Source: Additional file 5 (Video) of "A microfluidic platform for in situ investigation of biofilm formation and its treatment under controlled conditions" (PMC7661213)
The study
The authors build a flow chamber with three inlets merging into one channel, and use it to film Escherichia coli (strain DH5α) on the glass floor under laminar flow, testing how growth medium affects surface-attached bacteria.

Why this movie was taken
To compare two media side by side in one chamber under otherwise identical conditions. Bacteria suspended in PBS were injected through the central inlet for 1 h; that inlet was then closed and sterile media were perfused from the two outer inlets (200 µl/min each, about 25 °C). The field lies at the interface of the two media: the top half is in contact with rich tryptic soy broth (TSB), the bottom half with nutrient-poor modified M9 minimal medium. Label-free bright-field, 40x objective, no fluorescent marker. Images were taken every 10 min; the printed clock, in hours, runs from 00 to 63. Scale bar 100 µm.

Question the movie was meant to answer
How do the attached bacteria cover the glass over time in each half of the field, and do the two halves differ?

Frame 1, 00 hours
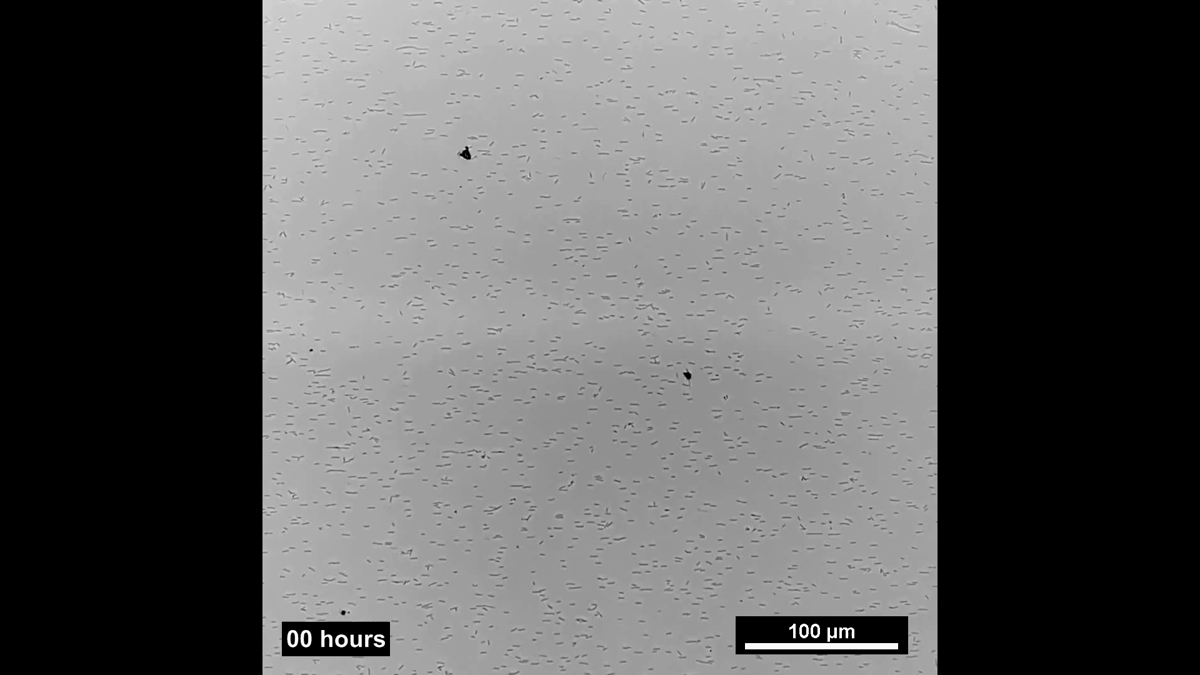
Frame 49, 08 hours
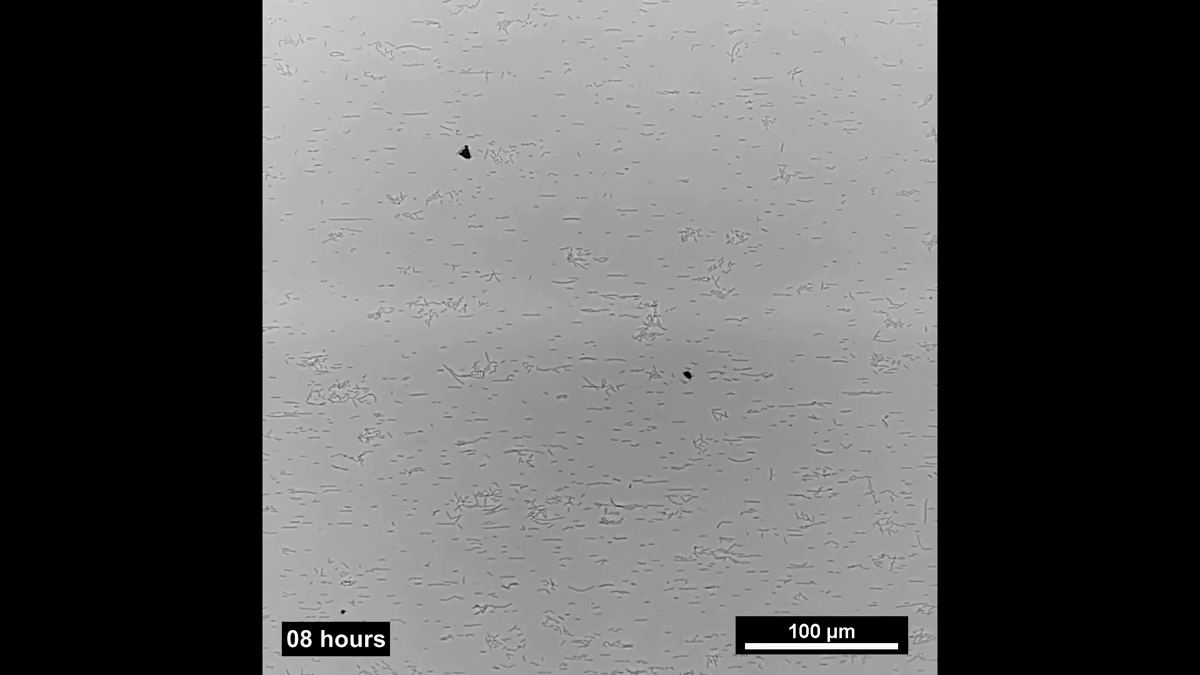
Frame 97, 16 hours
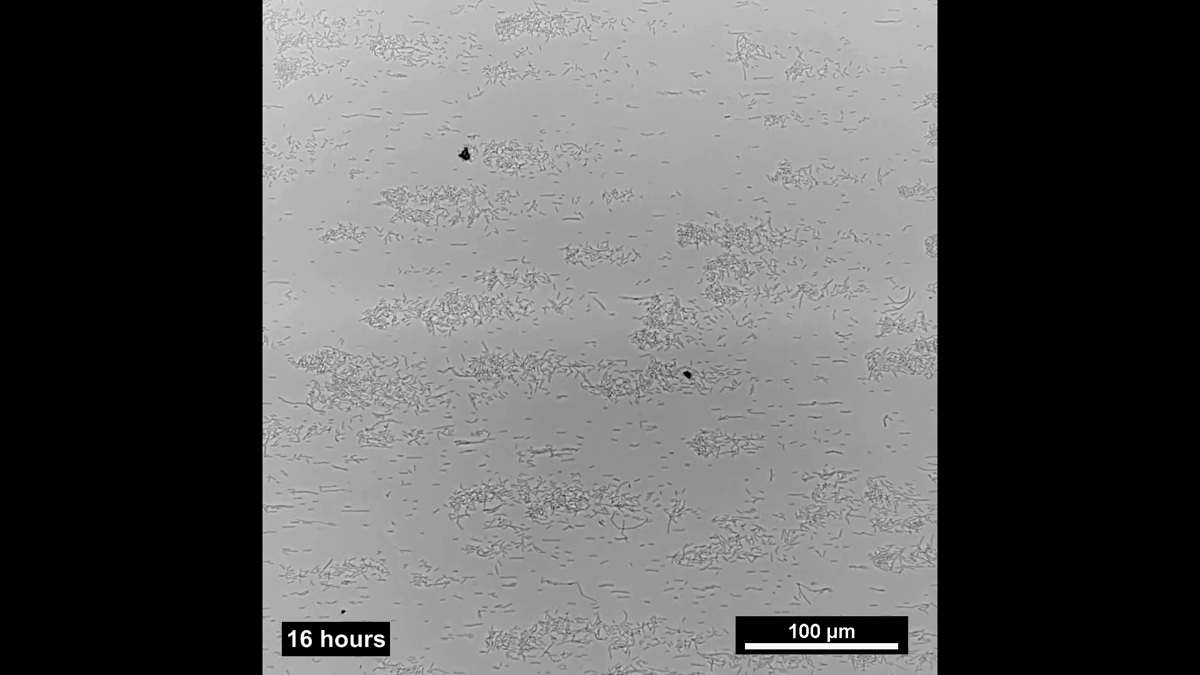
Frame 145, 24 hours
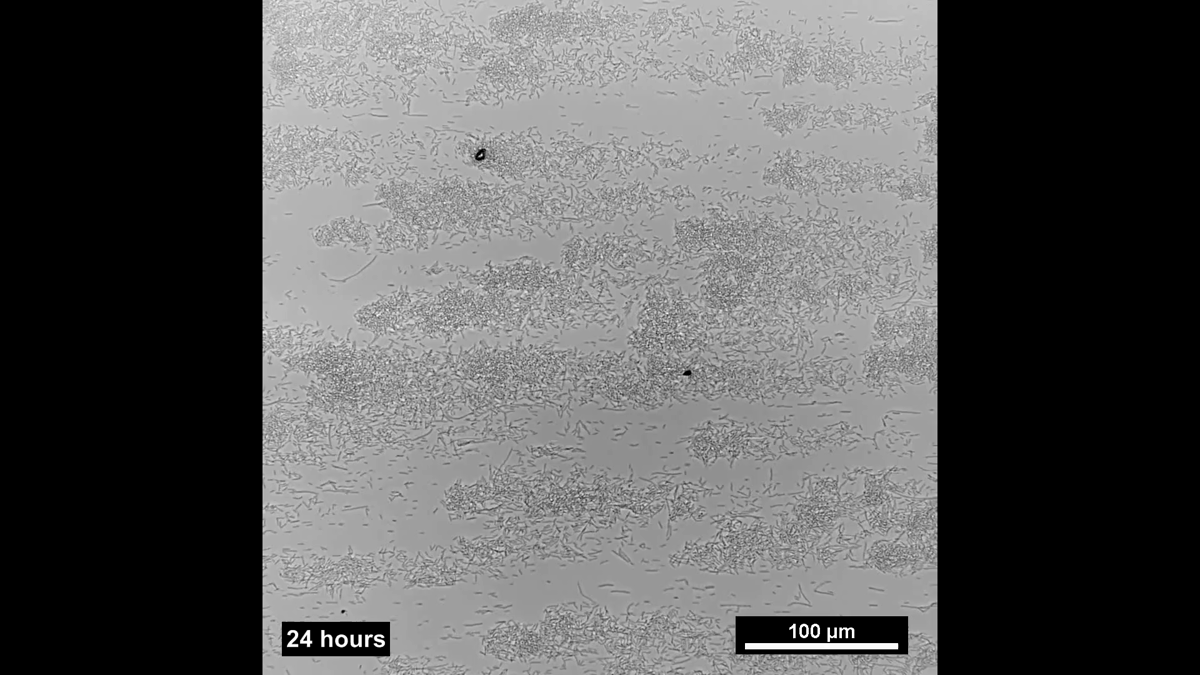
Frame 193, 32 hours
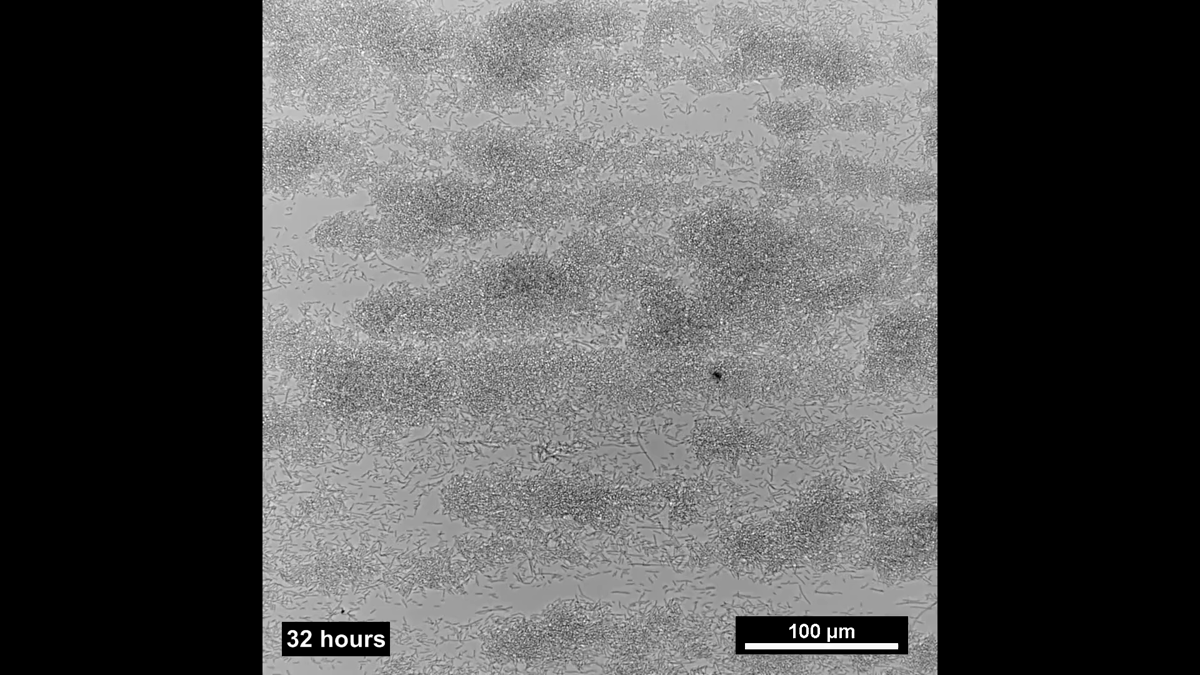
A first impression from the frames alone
A star-shaped microcolony of radiating rods later sits where the darkest nearby core forms. By about 7 h a few rods radiate from a common point, and the star is still recognisable at about 12 h. The same site, shifted slightly downstream, becomes a compact dark patch by 23-25 h and one of the darkest cores nearby by 32 h, although neighbouring streaks covered more glass earlier. Pole-to-pole rosettes have been described in E. coli. A founder held together at the poles may stack early because its daughters cannot slide apart. This is a single case, and its link to later thickness is inferred. The notes explain splaying only as chain buckling.

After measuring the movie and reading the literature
Star of bacteria beside, not under, dark core
One small star-shaped cluster of E. coli really does sit at the upstream end of what becomes one of the darkest biofilm patches, but the darkest spot forms about 20 micrometres downstream between the star and a newer cluster, and star-like shape did not consistently predict early darkening among other clusters.

What cannot be settled comes first. There is one clear star, no lineage tracking at 10-minute steps, no depth and no adhesin mutants, so the cause is untested. One measurement also counts against an ordinary reading: after allowing for cells present at 16 h, this site is still the darkest of 36 at frames 165 and 193, about 3 SD above the line.

The star is real. A single rod, tilted to the flow while most neighbours lie along it, hinges into a V at about 1.5 h, becomes a three-rod figure, folds into a bundle and, at frames 34-37, opens into a star around a different, downstream vertex. Its hub is visible to about 16 h. The sequence looks clonal, but that is inference; and since the vertex changed, the founder was not held at one point from the start.

The dark patch is real too. It climbs from 12th-13th among local darkness peaks at frames 90-106 to 3rd at 142 and first at 153, 165 and 193, beginning while a pale gap still separated it from the larger lower streak.

But the darkest point is not on the star. A cell settled about 37 px (roughly 25 µm) downstream at frame 48 and another in between at frame 54. The peak lies on the hub until frame 106, on the downstream colony at 114-130, on both at 142, and between them from 153; by frame 193 the hub is 0.20 and the core 0.37. This shift is not peculiar to stars: at frame 193, 8 of 15 splayed founders in the TSB half and 28 of 49 in the all-TSB movie have their local darkest point downstream, up from 3 and 6 at frame 98. That count does not show why; I saw tandem merging only here.

Star-like shape did not predict darkness elsewhere in any consistent way. Radial alignment, corrected for size, gave 0.03, -0.02 and -0.20 with later darkness (n=18), and scattered both ways in the all-TSB movie (n=25-53). Splayed founders beat straight ones in the TSB half (-0.49, n=33), weakly in the M9 half. Cell load predicts darkness (rho 0.80 here, 0.36 in the TSB movie).

In the first reader's favour, the star's downstream window was first of 16 to a high threshold, and frame-44 correlations lean that way without reaching significance. The site was, however, chosen because it is dark.

The source paper reports early clustering by retention and shows splayed clusters (Fig 4a), not this link. Polar adhesion foci setting second-layer onset are already published under agarose (PMC5856753). Verdict: observation confirmed, position better explained by a downstream merge, star-specific mechanism unsupported but not excluded.

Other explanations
1. The star makes its daughters stack early because their poles are held (the reader's reading). For: downstream window first of 16 to OD 0.15; hub first of 10 similar-sized founders to OD 0.1 at f44; excess over load, rank 1 of 36. In the TSB half all four darkening-time signs at f44 lean this way (-0.21 to -0.32, n=16, threshold about 0.5). Against: hub only 9th of 16 to OD 0.05 and 5th of 16 in OD at f193; darkest point off the hub; no consistent radial effect in MOESM4; the vertex changed between f20 and f34. About 0.15.
2. Any splayed, flow-misaligned founder beats straight aligned rods. For: in the TSB half orientation order against OD at f142 gives rho -0.52, p 0.002, size-adjusted -0.49 (n=33). Against: -0.25 size-adjusted in the M9 half (n=48), -0.16 in MOESM3 (n=61, not significant); untestable in MOESM4, where all 54 clusters are splayed. About 0.5 as a contributor; not specific to stars.
3. The lower streak overgrew the site. Against: clear gap at f142-153 while the core ranks 3 then 1. Below 0.05 for first darkening; merging with it may add darkness from about f172 on, as the peak drifts towards y=286.
4. Illumination or vignetting. Against: OD is divided by local early background and ranked within the frame. Below 0.05.
5. Chance plus selection: one colony of about 36, noticed because it is dark. Cannot be excluded; about 0.4, overlapping with the main explanation.

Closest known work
Nearest: PMC5856753 (opened, passages): E. coli adhesion is polar, strongest at old poles, creating adhesion foci; force at foci sets the number of cells when the second layer forms at the colony centre. Same: pole-held cells tied to onset of stacking. Differs: confined under agarose, no flow, no star founders. Left as new here: only one star followed under flow, and a darkest point lying downstream of the founder.
PMC4208374 (opened, passages): the planar-to-bulk transition occurs near the colony centre for mechanical reasons; agarose, isolated colonies.
PMC2818839 (opened, passages): on HA gel first daughters rarely slide in parallel and end in varied patterns; no later biofilm.
PMC6170782 (search opening only): Ag43 adhesion alters microcolony morphology.
Searches on rosettes, flow and multicellular E. coli gave no E. coli pole-to-pole rosette paper that I could open; that precedent is untested here.

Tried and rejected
Overgrowth by the lower streak: rejected for first darkening. Drift of the hub: rejected, hub fixed. Cell load as a full explanation: rejected for this site, which stays 2-3 SD above the load line. Radial shape predicting darkening: four founder frames, two movies, six outcomes each. TSB half: none passes the rough threshold (n=13-18, so a modest effect cannot be ruled out), signs mixed overall. MOESM4: two values against the idea (+0.41, +0.42, later darkening) and one for (+0.47) among 24 uncorrected tests. The radial score ranks the visible star first at f44 and f50, so it finds the case that can be seen. Random-order crops were not a blinded classification because the numbers were already visible.

